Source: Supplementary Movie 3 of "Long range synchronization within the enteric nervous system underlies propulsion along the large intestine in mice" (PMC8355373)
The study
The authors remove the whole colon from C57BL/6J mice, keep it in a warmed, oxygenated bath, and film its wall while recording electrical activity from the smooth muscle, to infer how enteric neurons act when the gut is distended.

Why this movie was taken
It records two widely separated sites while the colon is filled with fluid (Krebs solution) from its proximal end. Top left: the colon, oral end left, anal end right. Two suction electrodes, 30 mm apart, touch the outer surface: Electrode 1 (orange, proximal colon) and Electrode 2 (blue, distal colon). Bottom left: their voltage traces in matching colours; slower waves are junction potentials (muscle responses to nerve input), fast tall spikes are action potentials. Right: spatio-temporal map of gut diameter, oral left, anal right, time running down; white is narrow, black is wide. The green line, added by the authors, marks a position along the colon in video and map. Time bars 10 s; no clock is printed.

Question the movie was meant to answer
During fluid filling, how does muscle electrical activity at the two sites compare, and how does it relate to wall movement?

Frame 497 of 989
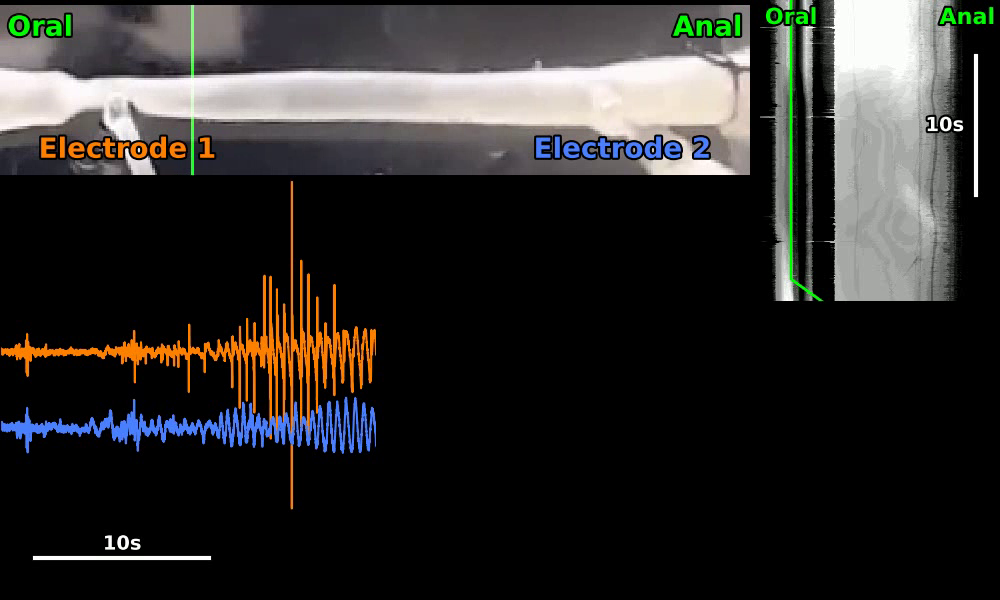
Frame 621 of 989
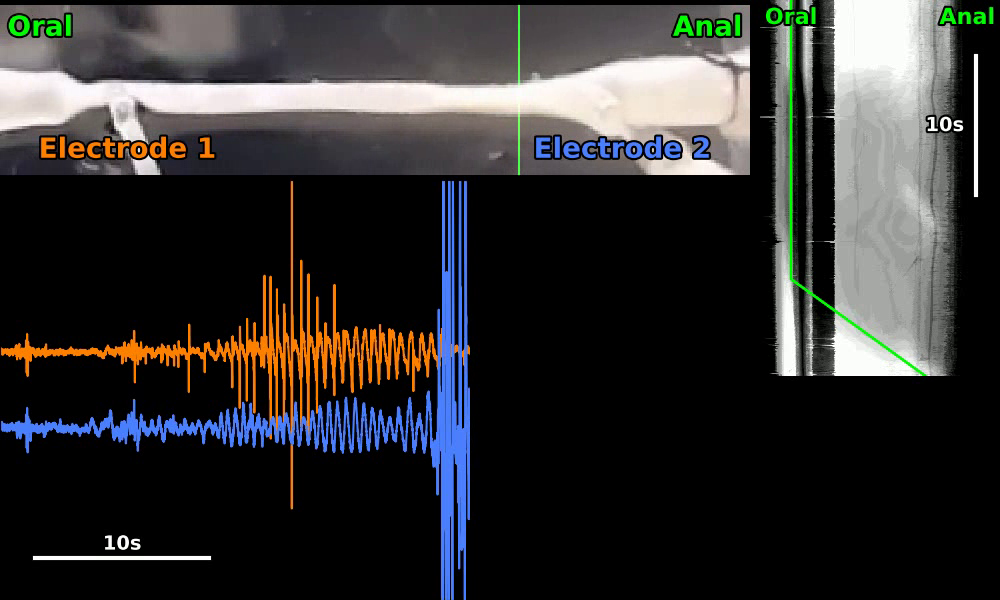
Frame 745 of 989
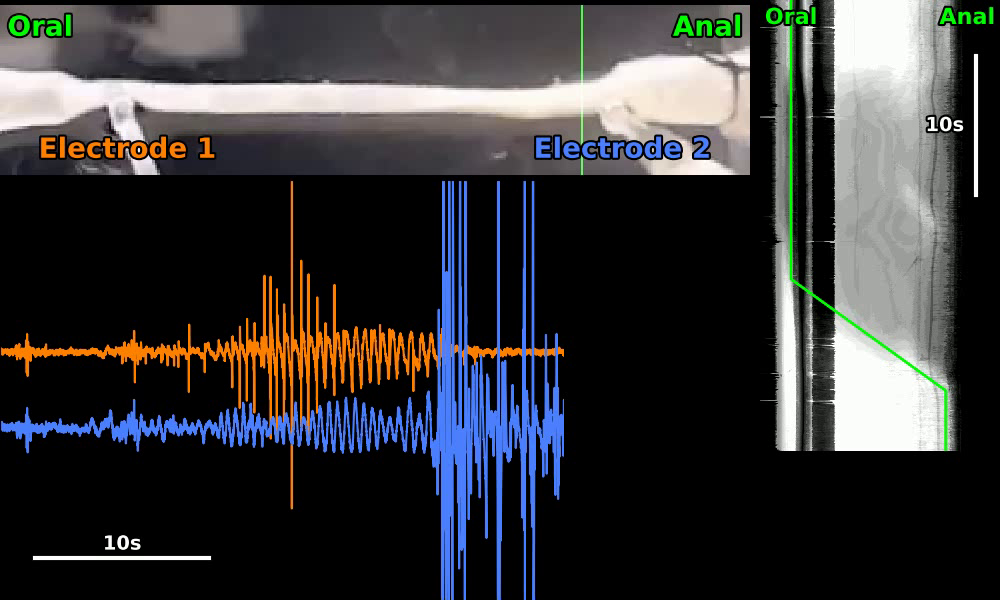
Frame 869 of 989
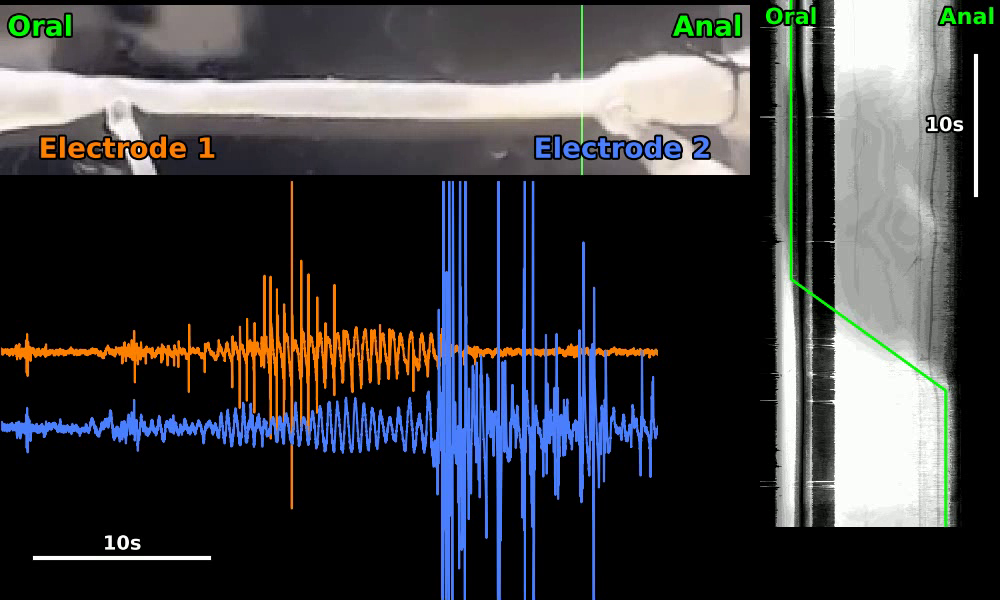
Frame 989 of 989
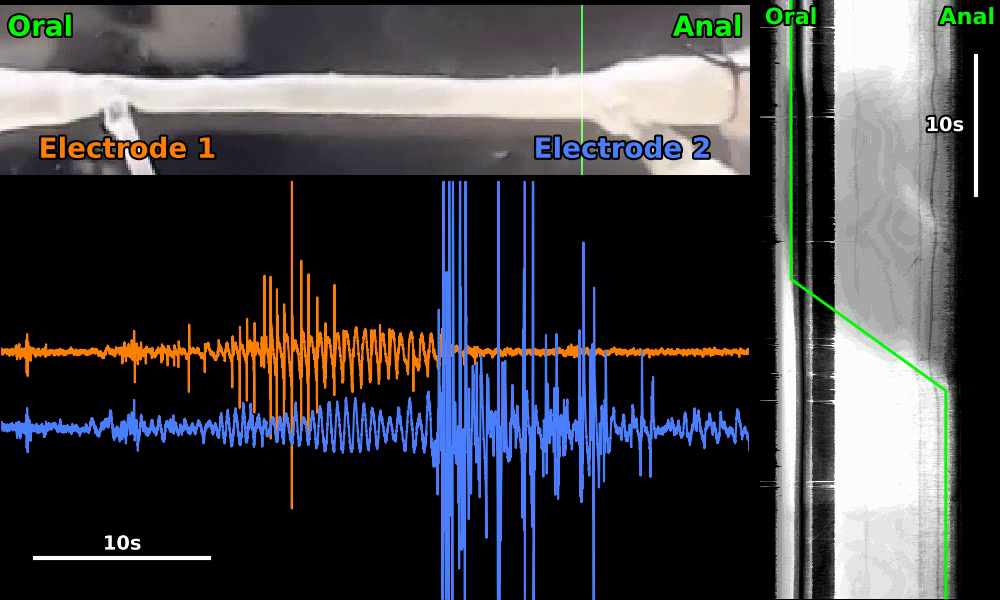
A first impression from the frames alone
Late distal spikes come as doublets on a slow beat of about 3.3 s. Seen: after the dense burst, the largest distal spikes fall in pairs near 29.5/30.1, 32.9/33.5 and 36.1/36.7 s. Spacing is about 0.6 s within each pair and 3.4 then 3.2 s between pair onsets, and spikes tend to get smaller from pair to pair. Proximal muscle shows no counterpart. The notes treated these as isolated leftover spikes and compared only the within-pair spacing with the 2 Hz rhythm. Inference: two rhythms may be nested, a residual fast neural beat gated by a slower local cycle. That cycle could be pacemaking by interstitial cells of Cajal, or rebound from repeated inhibition, released once the shared drive ends. Only three pairs exist, and smaller irregular spikes lie between them, so chance is possible.

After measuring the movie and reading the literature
Late gut spikes: no clear paired beat
In one recorded contraction of a mouse colon, three evenly spaced spike pairs seen late in the lower colon turn out to depend on leaving out other, equally large spikes, and the one comparable recording shows no such beat.

Two tests that the claim needs could not be run: raw traces from many contractions, and drugs that separate nerve from interstitial-cell pacing. What follows is one contraction, plus one comparable movie.

When the contraction reaches the distal colon, the muscle there fires a dense burst, then sparser spikes for about ten seconds. The first reader saw three doublets on a 3.3 s beat and suggested a slow pacemaker gating a fast neural rhythm.

The six spikes are real, at 29.44/29.89, 32.75/33.37 and 36.07/36.63 s, and Fig. 3c draws them too. The doublet beat depends on which spikes are counted. They are 6 of about 13 peaks between 29 and 37 s. An omitted pair at 30.62/31.24 s is taller than the last accepted pair, so no height threshold separates them as the claim needs. The tallest late spike, at 27.98 s, is single. The 32.5-34 s group has three or four spikes. Grouped without selection, onsets are 1.46, 3.09 and 3.54 s apart at most thresholds.

What is the activity instead? With small peaks included, 13 peaks have a mean interval of 0.60 s and CV 0.19, which suggests a decaying tail of the paper's ~2 Hz rhythm with uneven spike heights. This is my preferred reading, at about 60%, not a demonstration. Scrambled versions of the trace, passed through the same detector, already give CV 0.26-0.31, so the regularity is marginal (p 0.016-0.047). It disappears at thresholds of 25 px and above. Flat noise from Electrode 1 also gives a median near 0.67 s, though more irregular. Plain irregular decay therefore stays a serious rival. Whether nerves drive these spikes is untested.

Some evidence favours a slow cycle. The linear envelope has an autocorrelation of 0.34 at 3.31 s, and height shuffling gives p = 0.0007 at that period, chosen afterwards, or 0.012-0.063 for any period. Against it, the value on a log scale is -0.03, there are only about two cycles, and Movie 5, the only other movie in which a front reaches the distal electrode, shows no doublets and no such peak (0 of 1). Movie 1, at a mid-colon site, also lacks it.

Interstitial cells in mouse colon cycle at about 15 per minute (PMC7806270), so a nested rhythm is biologically possible. The paper plots these spikes without comment in the passages I read, and its 0.5-3.5 Hz filtered analysis would not have tested a 0.3 Hz beat. Nothing new is established here.

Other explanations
1. Irregular decaying spikes with no rhythm (about 27%). For: the threshold dependence, marginal scramble tests and irregular Movie 5 tail. Against: a low CV at the 12 px threshold and agreement with the earlier interval.
2. Slow interstitial-cell pacemaking gating the spikes (about 7%). For: submucosal interstitial cells in mouse colon fire at about 15/min with ~2 s clusters that pace muscle (PMC7806270); last group gaps are 3.1-3.5 s and the linear envelope peaks at 3.3 s. Against: the 27.98 s spike and the 30.62/31.24 s pair break the cycle, two cycles only, absent on a log scale and in Movie 5. Ano1 block was not done.
3. Rebound from repeated inhibition (about 3%). For: the paper infers descending inhibition. Against: no 3 s inhibitory cycle was identified; untested.
4. Mechanical or display artefact (about 3%). Clipping hides true heights at 27.98 and 29.44/29.89 s, but Fig. 3c shows the same spikes. Motion at Electrode 2 has a regular ~0.5 s ripple throughout, probably video coding; no visible 3 s component after 27 s.

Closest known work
PMC8355373 (source, opened) is nearest: same trace plotted in Fig. 3; reports ~2 Hz junction potentials and spikes (1.57 +/- 0.36 Hz in mid colon); does not describe the late clusters. PMC7806270 (opened at keyword passages): mouse colon submucosal interstitial cells, ~15/min calcium clusters pacing muscle; similar time scale to the supposed beat, but calcium imaging of isolated tissue, no colonic motor complex, no nested spikes. PMC7418536 (abstract only): ~2 Hz myenteric firing in colonic motor complexes. PMC9837477 (abstract only): guinea-pig distal colon, suction electrodes with video. What is left as new: nothing established; only an untested two-cycle height modulation.

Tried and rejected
My own first claim of a clear 0.6 s train was narrowed: scrambled traces through the same detector give CV 0.26-0.31, so the observed 0.19 is only marginally special (p 0.016-0.047), and higher thresholds destroy it. Fixed-lattice fit: period 0.55 s, resultant 0.73 or 0.58 depending on the split beat. Claimed slowing of intervals (0.51, 0.56, 0.73 s) rests on few peaks (5 in the last window) and is not relied on. Unsmoothed envelope: narrow 3.3 s peak (0.20-0.22), negative at 3.0 and 3.6 s. Log envelope peaks at 2.81-2.98 s, weak (0.01-0.18), a check. Wall width and motion: no visible 3 s cycle, coarse resolution. First scale-bar reading was wrong and replaced. Six searches gave no title or opening about late doublets or nested rhythms. Could not run: raw data at other contractions, TTX/hexamethonium or Ano1 block.

